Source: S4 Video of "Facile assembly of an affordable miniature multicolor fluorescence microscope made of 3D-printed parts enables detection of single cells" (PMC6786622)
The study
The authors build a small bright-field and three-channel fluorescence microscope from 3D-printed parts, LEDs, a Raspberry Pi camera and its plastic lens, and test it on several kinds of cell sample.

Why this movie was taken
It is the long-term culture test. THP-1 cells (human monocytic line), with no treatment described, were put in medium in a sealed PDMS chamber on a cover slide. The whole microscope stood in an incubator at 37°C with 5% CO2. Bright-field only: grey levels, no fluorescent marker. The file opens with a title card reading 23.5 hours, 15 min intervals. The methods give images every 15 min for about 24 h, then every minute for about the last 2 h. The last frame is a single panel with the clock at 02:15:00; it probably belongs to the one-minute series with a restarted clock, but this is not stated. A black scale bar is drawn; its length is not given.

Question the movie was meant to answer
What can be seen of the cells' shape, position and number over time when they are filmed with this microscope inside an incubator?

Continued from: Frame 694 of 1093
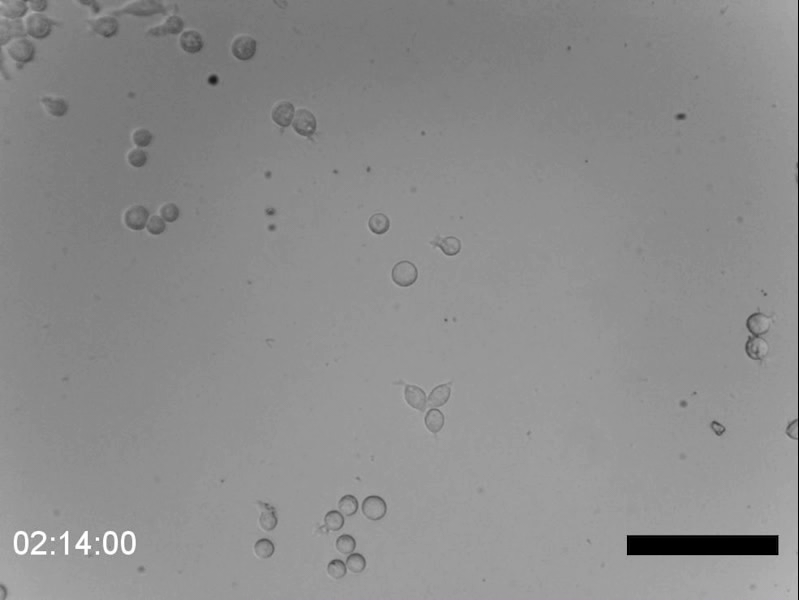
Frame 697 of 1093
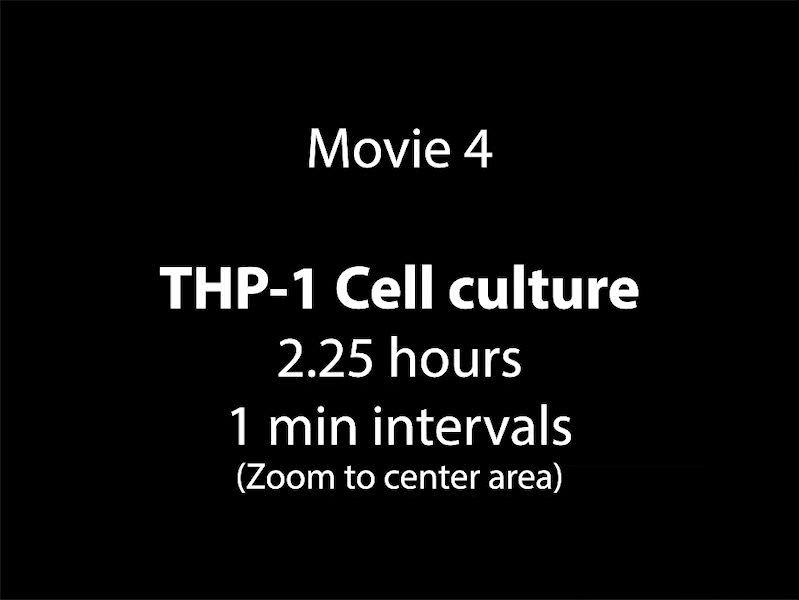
In the last minute of the one-minute series, the THP-1 cells' processes act as leading fronts. The small tailed cell near the central round cells moves about half its diameter toward its process, which shortens as the body catches up. The tailed cell toward the upper left also shifts toward its pointed end. Neighbouring round cells and debris hardly move, so this is active crawling, probably by actin assembly in front and myosin contraction behind. The touching pair near the far edge also edges outward, so its earlier stop was only a pause. The three tapered cells hold their contacts and outward points, consistent with a steadier grip on the glass.

The cells are now hidden by a card announcing the central area, enlarged, over the same 2.25 hours. It is probably the same recording, so any divisions there would be repeats rather than further growth, though protrusions and furrows may be easier to judge.

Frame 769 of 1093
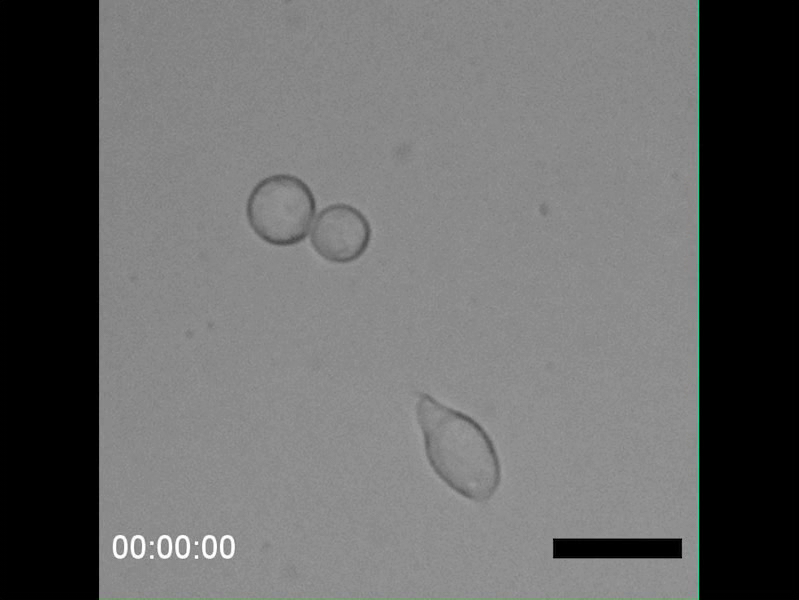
At the restarted clock's zero, the lemon-shaped THP-1 cell is still polarised and probably gripping the glass, shortly before the rounding and division already described. Its position below the central pair confirms a replay of the same culture, not a new stage of growth. The enlargement refines my earlier reading of its point as simply a taut adhesion: it is a pale, blunt lobe with a faint wisp at the tip, partly set off from the body by a curved boundary. A pseudopod filled mainly with actin and cytosol would look like this, though a bleb or a retracting tail could too. One still image cannot show whether it is advancing.

The central pair are smooth spheres meeting over a very small area, so cortical tension probably outweighs weak cell-cell adhesion. The smaller cell is about four-fifths of its partner's diameter, or a little over half its volume, so it may be a recent daughter that has regrown little, but size cannot establish ancestry.

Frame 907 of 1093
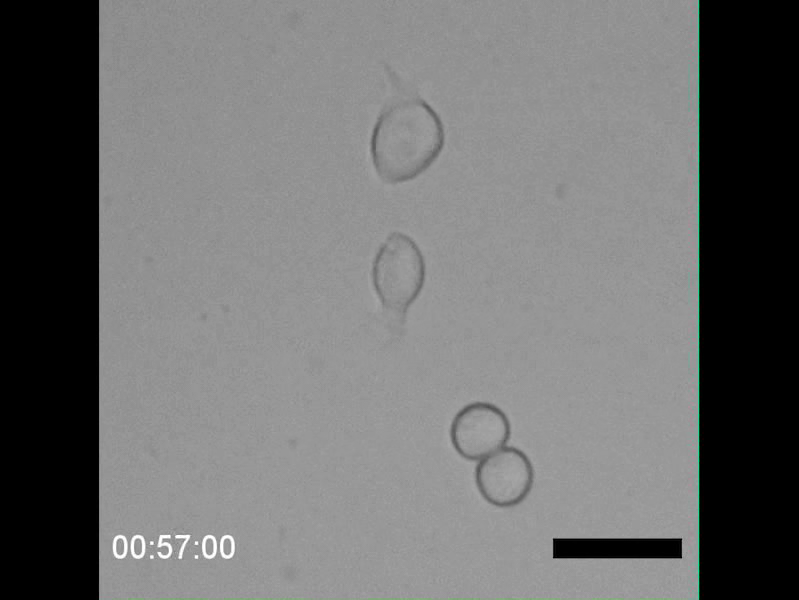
The enlarged THP-1 cell completes mitotic rounding and division: its pale lobe is gone by 3 min, it stays round to slightly oval through 30 min, shows a waist at 32 min, is deeply furrowed at 38 min, and is two daughters by about 45 min. It rounds where its body lay rather than advancing toward the lobe, so my pseudopod reading now looks less likely than a withdrawn process. The daughters line up within about ten degrees of the mother's former long axis. In adherent cells generally, cortical cues and retraction fibres can preserve such an axis through rounding and orient the spindle (PMC7521479), but one division could match by chance.

The central pair is motile from about 8 min, when the smaller cell spreads first. The larger cell flattens into a thin, ragged sheet at 19 min, is nearly round at 28 min, then sends processes from both ends. The two cells separate, rejoin by 38 min, and part again with processes pointing away from each other, so their contact is reversible. The daughters are still round and touching at 57 min, suggesting their cortices remain tense.

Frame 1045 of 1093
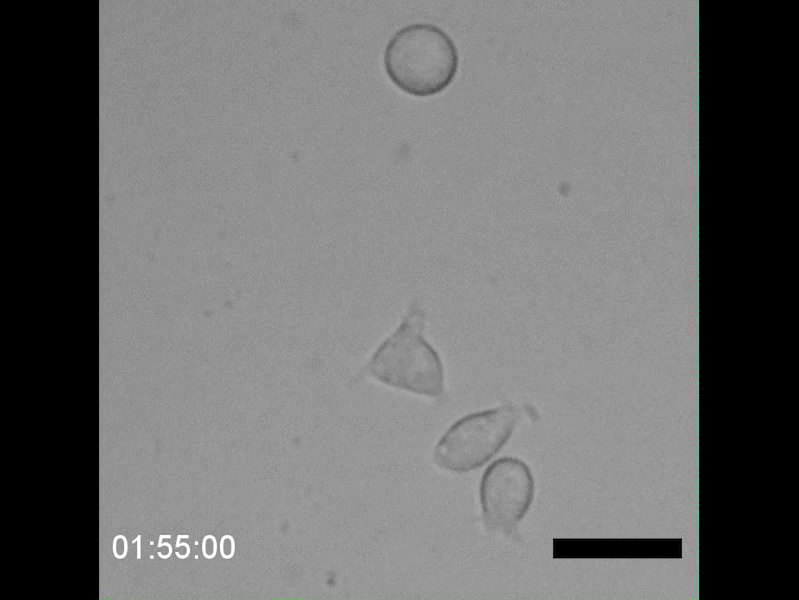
The daughter cells regain adhesion one at a time, although they are the same age. One has spread a pale lobe by 1 h 7 min, some 25 minutes after cleavage; its sister stays round until about 1 h 20 min and is tapered by 1 h 23 min. Both then repeatedly change shape without parting. Their mitotic cortices probably relax on separate schedules, or local contact with the glass triggers each one.

The upper cell shows that one process does not fix its direction. Its lower process lengthens until 1 h 17 min while the body barely moves, so it is pushed out rather than left behind. A second, ragged-tipped process forms at the opposite end from about 1 h 20 min, yet the body first shifts about half a diameter toward the lower one. Between 1 h 30 min and 1 h 32 min the lower process is gone and the body jumps most of a diameter the other way, as if a held end let go under myosin tension. By 1 h 42 min the cell is smooth and round, and stays put; whether this is lost adhesion or mitotic rounding is unclear. Its former partner flattens, then becomes three-cornered, probably held at several adhesions.

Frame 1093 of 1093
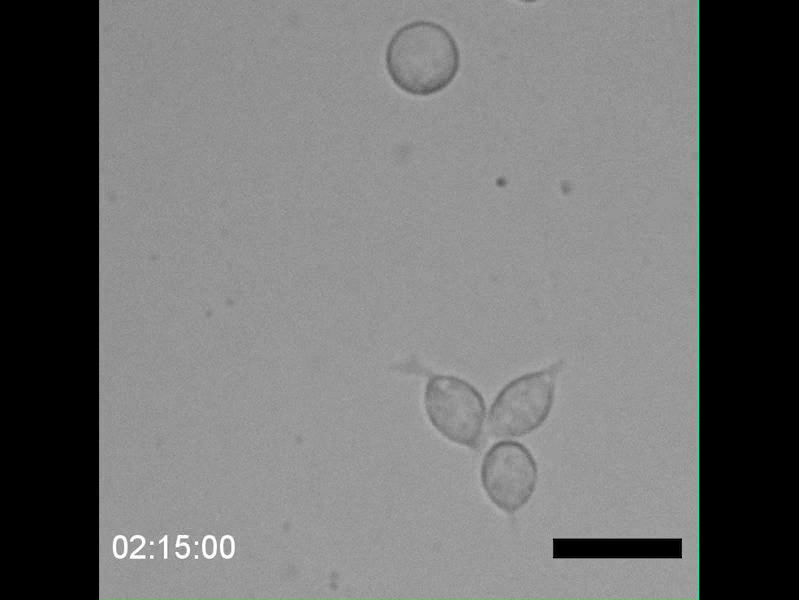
The two daughters let go of each other and then come back together, so their contact is reversible. By 1 h 58 min they have stretched apart, each with a ragged lobe at its outer end. The lower daughter then reverses polarity: it withdraws its outer lobe, shows a pale inner edge at 2 h 5 min, and moves up about half a cell length to touch its sister by 2 h 8 min. Actin assembly has probably moved to the inner end, with myosin drawing in the outer one. The three-cornered cell narrows and crawls in about one cell length. The tapered outer ends of these two incoming cells are therefore trailing tails, not just steady anchors. Mutual attraction is possible, but chance meetings and weak adhesion would also explain the gathering.

The upper cell stays round and uncleaved for the half hour since it rounded up, slightly longer than the lemon-shaped cell took from rounding to furrow, so arrest, lost adhesion and slow mitosis remain open. The nearby crawling and recent divisions show that this culture stayed active to the end.

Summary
THP-1 cells switch between a tense, round state and a weakly adherent, polarised one, and they do so while the culture grows. Probably, actin pushes out processes and myosin retracts them or rounds the cell. At the start the cells were round, ten whole and one partial; by 1 h one had extended a process, and it was probably two cells by 2 h 15 min. Seven cells divided between 5 h 15 min and 7 h, when the count rose from 16 to 24. Others followed near 15 h 30 min, 16 h 15 min, 16 h 30 min, 18 h 30 min, 21 h 45 min, 22 h and 23 h. The count was about thirty by 16 h 15 min and in the high thirties by 23 h 15 min, with some entry and exit. Each mother was replaced by two touching cells about four-fifths as wide.

In the one-minute series four divisions are caught. The lemon-shaped cell was nearly round by 3–5 min, had a waist at 32 min and was two cells by 44 min; others furrowed at about 50 min, 1 h 35 min and 1 h 52 min. The first daughters regained adhesion by about 1 h 7 min and 1 h 23 min, parted, then met again by 2 h 8 min. At 2 h 15 min they and a third, crawling cell were tapered, while the upper cell stayed round. The enlargement replays these events.

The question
The movie answers clearly for shape and position, and partly for number. Rounding, tapering and processes are visible throughout (frames 88, 250, 373, 1093), and the one-minute steps resolve crawling, process retraction and cleavage furrows (frames 478, 619, 694, 907, 1045). At 15-minute steps, identities are often uncertain and cleavage falls between images, though mothers and daughter pairs can be told apart by size and place. The visible count more than triples (frames 73, 229, 298), largely with divisions, but cells cross the field edges and crowd at one side, so this is not a growth rate. Continued division and movement show that cells remained active in the incubator; without a viability marker or unimaged control, normal health and growth are not established.

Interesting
1. Untreated cells repeatedly grip, crawl and round up. This could be a reversible adhesive state rather than macrophage differentiation. I am confident of the shape changes and fairly confident of active crawling, since neighbouring cells and debris stay put, but not of its cause. Track cells on coated and non-adhesive glass, label actin and block integrins or myosin, and check CD11b and CD14.

2. Sister cells regained adhesion about 15 minutes apart. Unequal cortical relaxation or chance contact with glass could explain it. The delay is clear in one pair, the mechanism speculative. Measure many pairs with myosin and focal-adhesion reporters, using interference reflection to see glass contact.

3. One cell divided within about ten degrees of its former long axis. Retraction fibres or cortical cues might preserve polarity through mitosis. Confidence is low, from one event. Compare axes before rounding and at cleavage in many cells, label spindles and membranes, and use micropatterned adhesion to set the axis.

